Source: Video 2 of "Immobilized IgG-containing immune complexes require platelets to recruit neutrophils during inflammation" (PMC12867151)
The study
The authors use a microfluidic flow system, cells from healthy volunteers and patients with rheumatoid arthritis, and a mouse arthritis model to study how platelets and neutrophils behave on deposited IgG immune complexes.

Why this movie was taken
It is the with-platelets condition, paired with a movie without platelets. A microchannel was coated with immune complexes (heat-aggregated human IgG). Human platelets were flowed through first, the channel was washed, then isolated human neutrophils were perfused at a shear stress of 2 dyn/cm². Single greyscale fluorescence panel; the methods describe neutrophils labelled with CellTracker Green (CMFDA) for this assay, but the movie legend does not name the dye. Platelets, if labelled, carry a different dye (CellTracker Orange); no separate platelet channel is identified here. Flow direction is not stated. Magnification 200x, one frame every 30 s for 12 min, starting after 3 min of flow; printed clock (min:s) runs 03:00 to 15:00. Scale bar 50 µm.

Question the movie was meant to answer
How do neutrophils behave on this surface under flow, and does their number or arrangement change over time?

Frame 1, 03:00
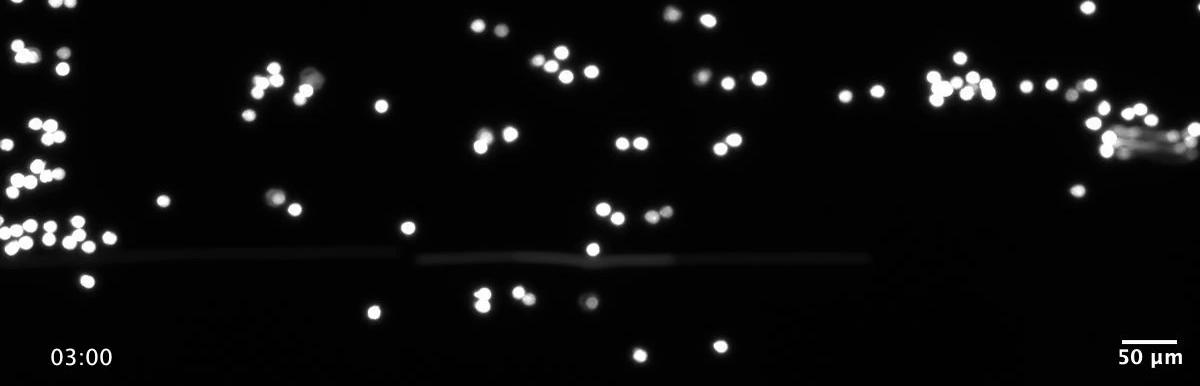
The system is a model of an inflamed vessel wall or joint surface where IgG immune complexes have deposited. From other work, human platelets bind such complexes through FcγRIIA and become activated (PMC4546160), and activated platelets expose P-selectin, which captures flowing neutrophils through PSGL-1. Neutrophils can also grip IgG directly through FcγRIIA and FcγRIIIb. The integrin Mac-1 cuts both ways: in cells carrying FcγRIIA it lowers capture by immobilised complexes under flow until it is activated, yet increases spreading of those that bind (PMC6265255). Shear drags against these bonds, so the test is whether neutrophils arrest, roll, cluster or detach over a platelet-bearing surface. The platelets are not identifiable here, so their part must be inferred, mainly against the platelet-free movie.

After three minutes of flow, roughly a hundred neutrophils are already at the surface. Most are compact, round and sharp, so they moved little during the exposure, though one frame cannot separate firm arrest from slow rolling. A few are broader and dimmer, with a bright centre and a pale surround, so they have probably begun to flatten. The cells sit as singles, pairs and uneven groups, perhaps where platelets or complexes are dense, or where captured neutrophils snag newcomers. Long faint streaks probably are unattached cells sweeping past, placing flow along the channel's long axis, direction unknown. The blurred bundle beside one group may be loosely tethered cells or material moving in the flow.

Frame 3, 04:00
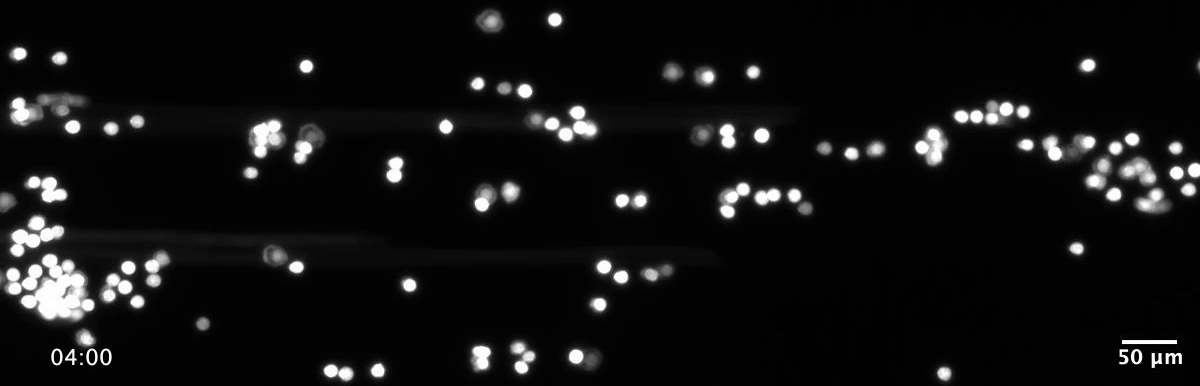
Neutrophils are arriving faster than they leave, and much of the gain is beside cells already held. The whole field shifts together by about 55 µm across the flow axis in the first 30 s, a view shift rather than crawling. Relative to it, many singles, pairs and quartets keep their arrangement, which argues for firm arrest, probably strengthened by integrins. Arrest is not universal: one cluster of about ten loses most of its cells by 03:30, then a single cell beside it becomes the start of a short chain by 04:00.

The largest group first gains neighbours, then a dense overlapping pile within 30 s. Captured neutrophils probably snag others, directly or through platelets, though a preformed clump could have landed.

The dim, broad cells are adherent: they stay in place, and several formerly compact cells join them, becoming dimmer and broader with a faint rim. This suggests spreading, but dye loss from damaged cells or lifting out of focus is possible.

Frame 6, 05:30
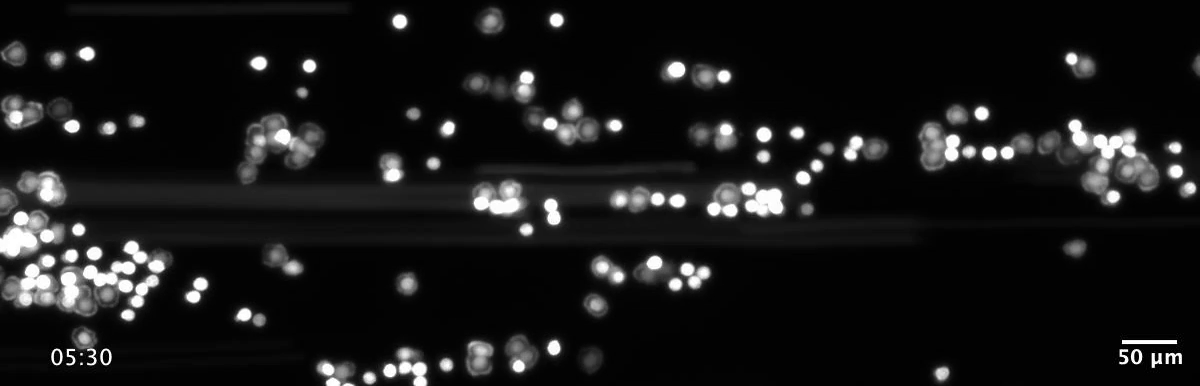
The captured neutrophils are now spreading on the surface, while later arrivals attach loosely beside them. Cells that were compact at 04:00 become broad and dim in place, with a brighter centre and pale margin; one tight group opens into a rosette of flattened cells. Growing footprints make spreading likelier than defocus, since a thinner cell gives less dye signal per area, though leakage from damaged cells could add to the dimming. FcγR engagement with immobilised IgG, with Mac-1, probably drives this, akin to frustrated phagocytosis. Some isolated cells stay round, so timing varies.

Loose clusters turn over within 30 s. The largest pile has thinned by 04:30 to separate round and spread cells, so it was not a stable aggregate. Two other bright clumps appear at 04:30 and 05:00 and are mostly gone one frame later. Spread cells mostly persist, while compact newcomers join their edges, so adherent cells probably slow or snag passing ones, with or without platelets.

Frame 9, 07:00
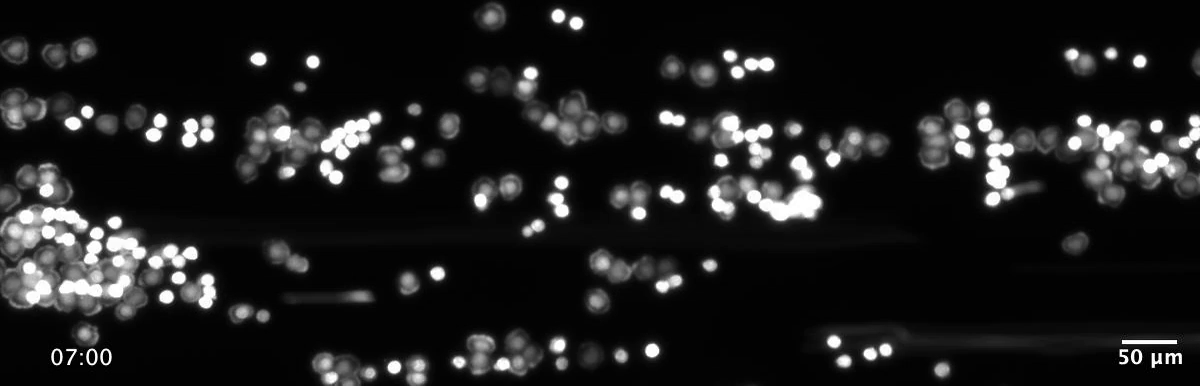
The neutrophil groups are growing by adding new cells to anchored, spread ones. Around several groups the compact newcomers line up mostly on the same side along the flow axis, probably downstream, as expected if passing cells brush held ones and attach just beyond them. That resembles secondary capture, but a continuing patch of platelets or complexes could guide it too. Not all arrest needs a neighbour: three cells land in a previously empty stretch by 06:30, and a fourth is present there by 07:00.

Spreading can be quick: one cell present beside a spread neighbour at 06:00 is dimmer by 06:30 and broad by 07:00, while some isolated cells stay round throughout. Either FcγR engagement or the priming state probably differs between cells.

Firmness still tracks spreading. Spread cells stay put, whereas the 05:30 pile loses several compact cells by 06:00, and a clump seen at 06:30 has largely dispersed as a denser one appears nearby at 07:00. Net accumulation continues despite this turnover.

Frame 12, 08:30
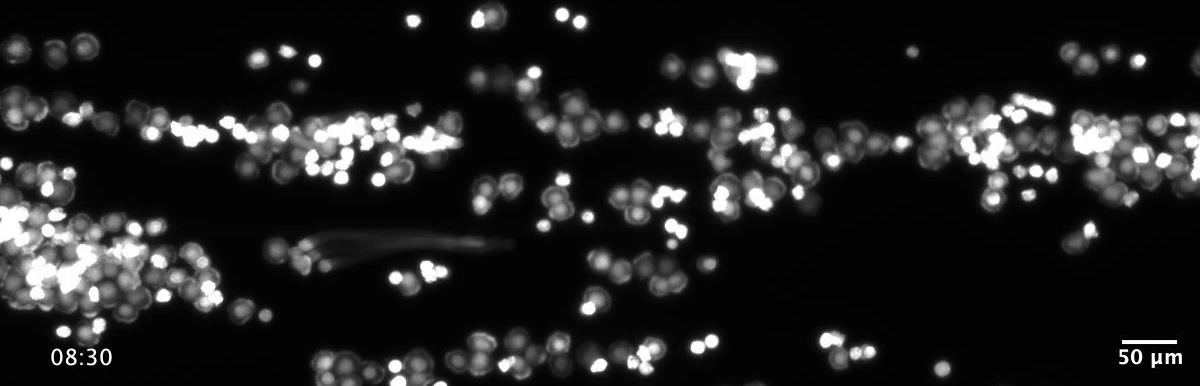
The neutrophil groups are now merging into strands along the flow axis, as newcomers fill gaps between already anchored cells. The scattered row near the upper left has become almost continuous with its neighbouring group, and the largest group is denser. This strengthens the case for capture by held cells, although a platelet or immune-complex track could still guide it.

Spreading anchors the groups cell by cell. In one pair, one neutrophil is broad by 07:30 and its partner by 08:30; nearby, a lone cell flattens mostly between 07:30 and 08:30.

Clump fate differs. The bright pile at 07:00 is gone by 07:30, leaving spread cells, whereas another built on compact cells by 07:30 tightens and is still there at 08:30. This qualifies the earlier view of clumps as transient; more integrin or platelet bridging may hold it.

The streaked plume beginning at a spread pair probably is cells sweeping past or briefly tethered; a few cells have joined that pair.

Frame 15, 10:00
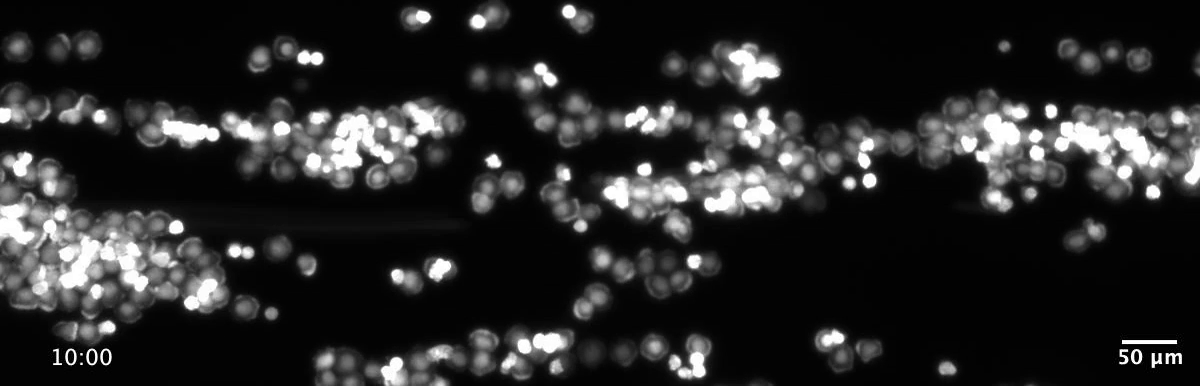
The neutrophils are extending their strands around spread cells, while weakly held newcomers still come and go. Two neighbouring rosettes become almost joined between 09:30 and 10:00; that gap looks hazy, so some bridging cells may be stacked or still moving. A bright pile at the end of the upper-left group is lost by 09:00 and that end refills by 10:00, and four compact cells appear beside the persistent clump at 09:00 but are gone by 09:30. The clump itself holds, now with broad cells at its edges, so spreading beneath or around it may anchor it.

Spreading takes about a minute or so: a compact cluster below a rosette contracts into a tight pair, then broadens by 10:00.

One dim, isolated cell seems to move rightward along the flow axis in shrinking steps, probably rolling or creeping as bonds accumulate. This tentatively sets flow rightward and supports downstream capture. The plume is gone by 09:00, though the spread cells at its root remain.

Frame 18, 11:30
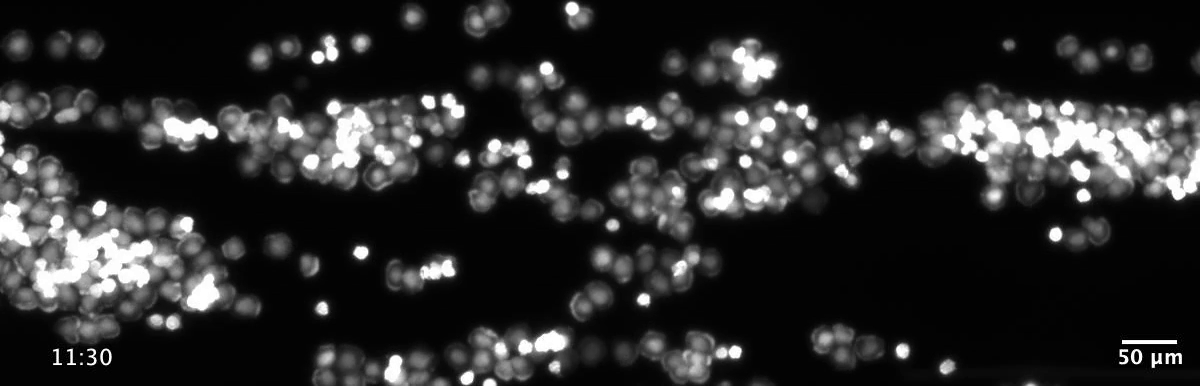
The neutrophils are consolidating into strands on the right, while loosely held layers peel away elsewhere. The bright cells that nearly joined two central rosettes at 10:00 are mostly gone by 10:30, leaving the spread cells and a reopened gap; that bridge was weakly attached, as suspected. By contrast, compact cells fill the right-hand strand into an almost continuous band by 11:30.

Spreading continues at different rates. A round cell above the rosette shows only a faint skirt at 10:30, dims sharply by 11:00 and is still widening at 11:30, from about 22 to 28 µm across. Its main drop in height thus fits within about 30 s, while its edge keeps advancing for longer. A compact cluster near the lower edge of the view opens into a rosette by 11:30, yet most of a new foursome caught near a spread pair stays round for a minute.

One round cell creeps rightward by roughly 13, 10, then 4 µm per 30 s, after having crept at a similar pace since about 09:00. The late slowing resembles the earlier dim cell and strengthens the case for rightward flow; accumulating FcγR, integrin or platelet-mediated bonds probably brake it, though the molecules are unseen.

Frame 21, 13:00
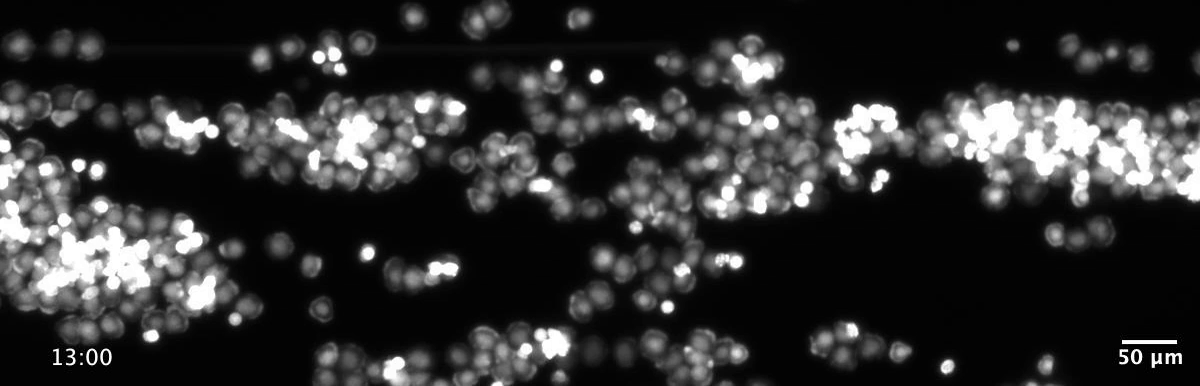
The neutrophils are still adding a mobile layer on top of and beside an anchored, spread one, and the loose layer appears to pass downstream. A compact clump lands on the strand right of the central rosette by 12:00. A second appears on the rosette's spread cells at 12:30 and is gone by 13:00, just as the first enlarges into a curved pile. A handover rightward would fit the flow direction inferred before, though separate loss and arrival are possible. The spread cells beneath the lost clump remain.

Flattening continues without a close neighbour: an isolated round cell near the lower-left mass dims by 12:00 and is broad by 12:30, so contact with the surface alone probably suffices. Elsewhere a compact cluster opens into a ring of spread cells.

The round cell that had been slowing speeds up again, creeping rightward by about 3, 8, then 10 µm per 30 s toward the rosette. Its bonds therefore do not simply accumulate to a stop; they probably keep breaking and re-forming under shear. One broad, very dim cell beside the rosette stays in place even as two compact cells settle next to it, so low signal need not mean weak attachment, though dye leakage could explain why it is so dim.

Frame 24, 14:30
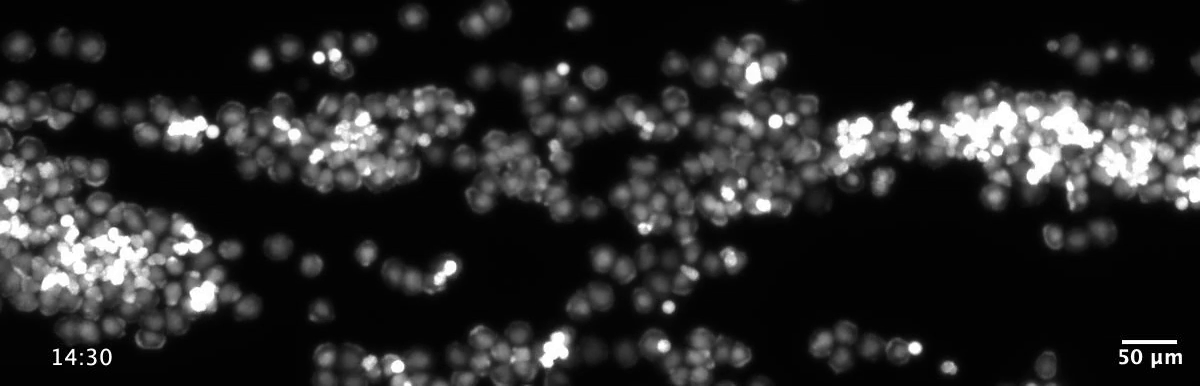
The neutrophils are mostly holding their ground: gains and losses of compact cells are close to balanced, while individual cells keep spreading. The lower-left mass seems to lose its bright layer at 14:00, but nearly every dim cell in view fades by the same sixth at that moment, so this is mainly a change in lighting or recording; allowing for it, the bright layer there is almost unchanged. Spreading is asynchronous. A round pair just beside the curved pile stays mostly compact until 14:00 but is broad by 14:30, whereas a lone cell above the lower-left foursome is already flattening by 13:30. FcγR and Mac-1 engagement probably drives this, since these cells widen as well as dim.

Flow still reshapes the loose layer. By 13:30 the curved pile splits and its right part shifts about 15 µm rightward, then holds; by 14:30 compact cells partly bridge the gap to the right strand. A bright cell with a streak on its right side at the tip of the upper central group at 14:00 is gone 30 s later, probably caught while detaching. The round cell that had been creeping reaches the rosette by 13:30 and stops there. A small dim cell, nearly still until 14:00, slips about 35 µm rightward and stops against a spread group. Both support rightward flow and show that held neutrophils can stop a moving one on their upstream edge.

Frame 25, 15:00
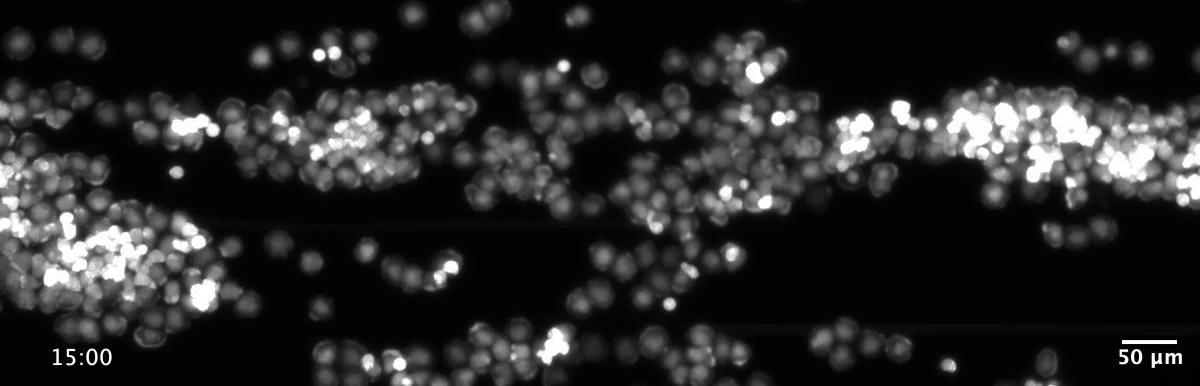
The neutrophils end in slow turnover over an anchored layer, with new arrivals roughly offset by losses. One compact cell lands on open surface between the upper-left group and the lower-left mass, while another leaves the right tip of the lower-right group. A few faint long streaks show that some cells are still passing, but they are too few to tell whether the supply has dwindled.

Beside the right strand, the bridging cells regroup into a tighter clump and one bright cell disappears over spread neighbours. A pair just below broadens and gains a rim, so spreading continues. The small dim cell that had stopped upstream of a spread group shifts about 10 µm onto its edge, again rightward.

Over 12 minutes, scattered neutrophils became dense, flow-aligned strands: many spread and held, while compact newcomers turned over on and beside them. In the paired platelet-free movie, neutrophils stream past and almost none arrest, so the platelets are probably what lets cells stop here. P-selectin on platelets may make the first capture, with FcγR and β2 integrins anchoring the base and held neighbours aiding later capture.

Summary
Neutrophils from the flow arrest on an immune-complex surface exposed to platelets, and the anchored cells become sites where more accumulate. At 03:00 roughly a hundred mostly round cells sit as singles and small groups, a few already flattening. By 05:30 many have spread in place, becoming broad and dim with a pale rim, while compact newcomers attach beside them. From 07:00 to 10:00 these groups lengthen and merge into flow-aligned strands. By 13:00 the strands are dense, with bright, compact cells over and beside a spread layer. Whole clumps of compact cells can vanish within 30 s, while most spread cells stay. Growth slows after about 12:30, and by 15:00 turnover is nearly balanced. A uniform dimming at 14:00 affects nearly all cells alike and reflects the recording, not cell loss. FcγR binding to deposited IgG and β2 integrins probably drive spreading and anchorage; in other work Mac-1 increases spreading on complexes but restrains FcγRIIA capture until activated (PMC6265255). Selectin-mediated capture on platelets or held neutrophils may feed growth. None of these molecules is visible here.

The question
Neutrophils mostly arrest, spread and hold; a minority creep or slip, nearly always rightward, and weakly held cells leave. Their number rises at least threefold, from about 95 distinguishable cells at 03:00 to over 300 by 13:00, and their footprint from about 7% to 37% of the view; both then change little to 15:00. Their arrangement shifts from small groups (03:00, 05:30) to merging strands (10:00) and dense, layered bands separated by nearly bare lanes (13:00, 15:00). The movie answers this behavioural question clearly, although overlap prevents an exact count and 30 s sampling misses fast rolling and tethering. In the paired platelet-free movie many cells stream past for most of the recording, yet only one lasting arrest is seen within the view, from 12:00. Together the pair strongly suggests that platelets enable arrest on these complexes, but it is one channel each, the platelets are not identifiable, and passing cells become rare late in the platelet-free movie.

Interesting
1. Growth concentrates beside held cells: from 03:30 to 08:30 about 80% of new bright cells appear within 25 µm of one already there, against 45% expected for random landing. The bias toward the downstream side is weak, and some cells stop on upstream edges. Neutrophils may capture neighbours, or platelet and IgG patches may guide them. The pattern is clear; its cause is uncertain, partly because clumps land together. Image platelets and IgG together, and block PSGL-1, P-selectin or L-selectin.

2. Spread cells rarely polarise or migrate: an upper-left trio keeps its arrangement from 05:30 to 15:00. Immobilised IgG may favour frustrated phagocytosis over crawling. I am fairly confident of the immobility, less of the cause. Image actin and the contact footprint, with FcγR or Mac-1 blocked.

3. Spreading is asynchronous: some cells lose most of their height within about 30 s and widen for another minute, while others stay round for minutes. Neutrophils may differ in priming, or local ligand may vary. Confidence is moderate, because dye loss can mimic thinning. The paper's own calcium movie shows pulsing signals on this kind of surface; track calcium, a membrane dye and a viability dye in the same single cells on uniform and patterned IgG.

